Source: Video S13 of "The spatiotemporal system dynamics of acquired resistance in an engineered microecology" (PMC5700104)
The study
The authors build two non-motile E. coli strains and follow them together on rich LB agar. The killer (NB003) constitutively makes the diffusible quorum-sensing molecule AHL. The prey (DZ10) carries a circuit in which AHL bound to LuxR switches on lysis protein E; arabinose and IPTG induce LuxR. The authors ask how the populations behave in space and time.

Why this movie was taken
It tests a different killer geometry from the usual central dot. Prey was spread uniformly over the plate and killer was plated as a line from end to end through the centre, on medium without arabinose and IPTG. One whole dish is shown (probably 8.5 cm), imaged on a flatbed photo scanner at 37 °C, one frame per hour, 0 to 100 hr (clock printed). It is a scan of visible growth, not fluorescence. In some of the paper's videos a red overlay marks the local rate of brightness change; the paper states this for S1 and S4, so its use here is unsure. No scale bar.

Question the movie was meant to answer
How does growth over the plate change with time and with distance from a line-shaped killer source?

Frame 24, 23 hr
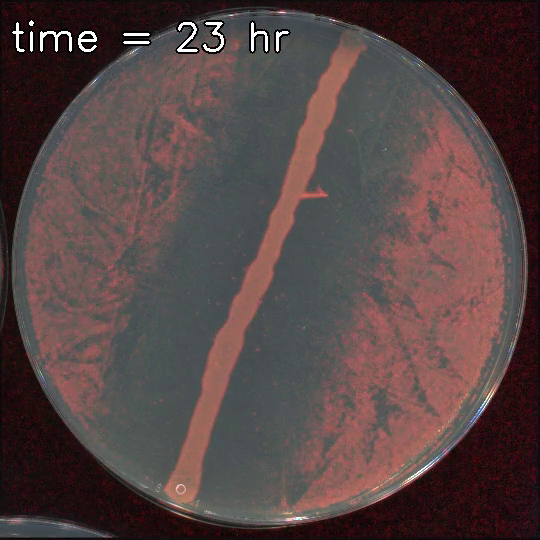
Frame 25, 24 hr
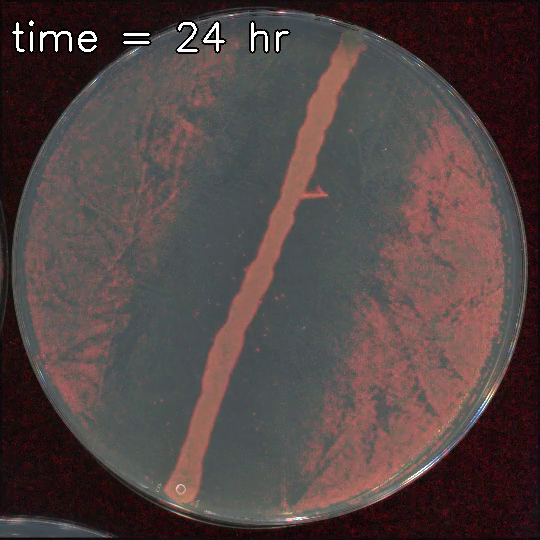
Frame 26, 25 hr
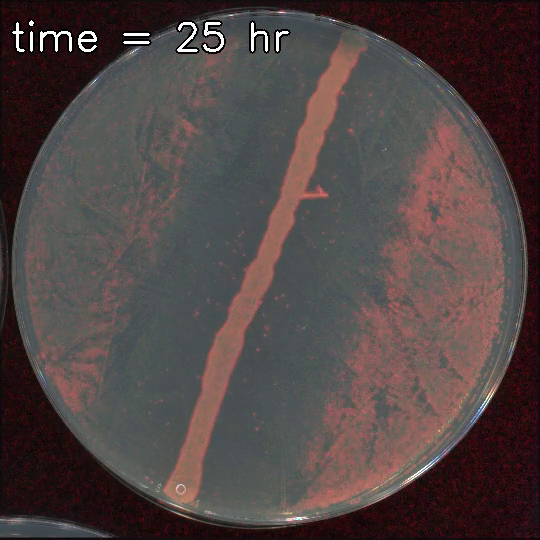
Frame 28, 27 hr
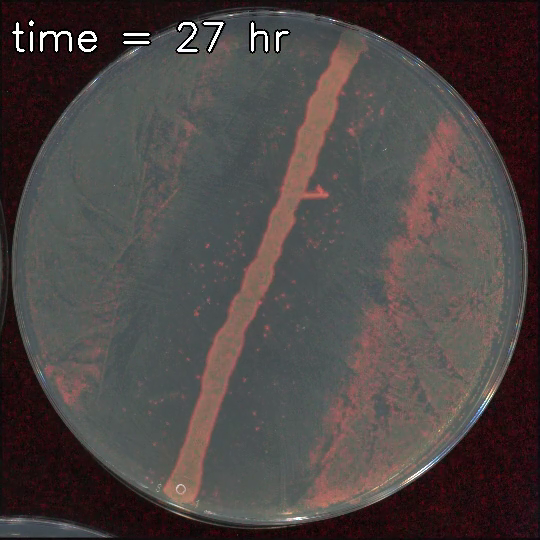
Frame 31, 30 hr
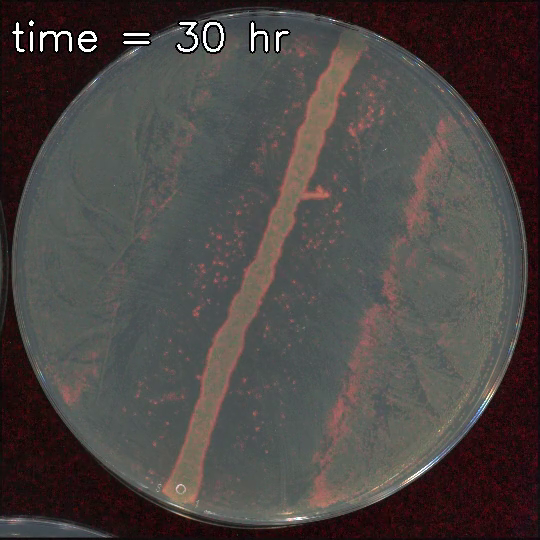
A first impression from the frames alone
Colony growth sweeps outward through the band as a wave, on for each distance and then off. Seen: the first active spots (23-30 hr) lie mostly within about 10 mm of the killer. By 34-37 hr the active colonies form a strip parallel to the line. By 40-45 hr activity lies farther out, against the lawn margins, while the inner colonies have stopped. Inference: pre-existing escape mutants scattered at random should all become visible at similar times, so the order needs a cause. Prey nearer the line was suppressed earlier, which would free nutrients and space sooner. Other possibilities are a nutrient or by-product gradient from the killer, or resistance arising later where prey was stopped later. The sweep is slower than the arrest that came before it, so it is not simply the same front delayed by a fixed time.

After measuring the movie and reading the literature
Colonies near the killer line appear first
In a dish where one E. coli strain poisons another, new colonies start appearing next to the poisoning strip and then farther and farther away, a roughly fixed time (about 15 hours) after the surrounding cells stopped growing, but growth does not switch off in a matching clean wave.

What is not tested comes first. No plate carries a marked lysis-proof prey at low density, no colony from this plate was assayed, and distance and local arrest run so closely together that I cannot say statistically which one sets the order. The cause is therefore inferred.

What is seen is an order. Prey beside the AHL-making killer line stop brightening at about 16 h, and the stop reaches 17 mm by 24 h. Colonies then appear in the dim band, nearest first: median onset 30 h at 4-6 mm and 39 h at 16-18 mm on 2 of 2 sides (rho 0.53, n=719). The order holds in 8 of 8 equal-contrast bands, beats 1000 shuffles, and is absent from synthetic colonies placed in the same frames. It appears in 4 of 4 other opened movies with separate colonies, rho 0.29-0.60. It is loose: near the line, onsets span some 16 h.

The 'then off' half is mostly wrong. Inner colonies are still active at 40 h, and the last ones stop near 50 h at all distances on this plate. But the median stop does drift outward, 0.54 h/mm, and in S12 and S14 the last stop drifts too, so a common end is not general. 'Slower than the arrest' is true only of the leading edge. The typical colony follows its own surroundings' arrest by about 15 h here, 20 h in S12 and 18 h in S14, whatever the arrest time: 3 of 3 plates tested.

That suggests local release, at about 50%: escape cells hidden in the lawn show once neighbours stop. Against it, arrest adds almost nothing once distance is fixed, while distance keeps 0.32-0.37 in S13. Slower outer growth is disfavoured here by flat slopes, yet slopes fall mildly outward in 4 of 4 other movies.

The main rival is a growth front from the killer. In S6, where prey has a broken lysis gene, the lawn brightens a second time in a front moving out at about 1.65 mm/h, although the paper reports no effect. This is one plate. Prey alone shows its wave much later, at 70-100 h.

The paper describes wave then colonies and its Fig S2 shows near colonies first, but it gives no onset or delay by distance. Competitive suppression is known from mixed cultures. What is left as new is the counted order and the fixed delay.

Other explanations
1) Killer-borne growth front (about 25%). For: in S6 lysis-defective prey rises to a near plateau, then rises again in a front from about 20 h near the killer to 34 h at 31-33 mm, 1.65 mm/h (green about 12 to 18 units), without killing. Fig S3 shows the prey-alone wave only at 70-100 h from another place, so the S6 front is not obviously that wave. Against: 1 of 1 plate opened (S7, S8 not opened); a weak order remains in S2 without killer; it is faster than S13's median sweep (about 1.1-1.35 mm/h from a check slopes).
2) Nutrient gradient slowing outer colonies (about 10%). For: maximum slope and final contrast fall with distance in 4 of 4 other movies (slope rho -0.21 to -0.25, contrast -0.29 to -0.55). Against: slope nearly flat in S13; lawn density at 24 h has the wrong sign at fixed distance (-0.18).
3) Mutants arising later farther out (about 5%): density does not rise over 6-16 mm, and origin time was not measured.
4) Release by the darkening 'kill wave', outer colonies only (about 7%): the lawn darkens at 30-36 h from about 20 mm both inward to about 14 mm and outward, and the 14-18 mm burst (39-42 h) follows. Inner colonies start at 25 h, before it.
5) Detection artefact (about 3%): synthetic control negative.

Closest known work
Nearest, opened: PMC5700104 (source): same plates, wave then colonies, speculated rate with proximity, snapshots with near colonies first. PMC7266357 (passages): sensitive E. coli suppress resistant ones by competition, and removing them lifts that; well-mixed bioreactors, no space. Left as new: a counted onset order and a fixed delay after local arrest on these plates. Not opened, abstracts only: PMC4161892 (colicin producer, sensitive and resistant E. coli in a spatial habitat), PMC8981919 (resistant E. coli in on-chip ciprofloxacin gradients), PMC4183559 (acetate feeding mutants in ageing colonies), PMC11840249 (inner colonies in inhibition zones). Searches 29-32, 34-36, 39 match titles and abstracts only.

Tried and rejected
Overlay as sole timing evidence (5-h window, unsigned). A clean on-then-off pulse: rejected, though median stop does shift outward. Contrast bands and synthetic colonies to explain the order away: failed. Lawn density as driver: wrong sign. Kill wave as cause of all colonies: rejected by timing. Local arrest as a better predictor than distance: not shown. Failed or partial runs: a check gave no output (redone in 38, 43); a check stopped on a formatting error (redone in 27). S6 blue-channel speed is unusable; the green one is used. Beyond about 18 mm in S13 detections mix with lawn texture and were not used.

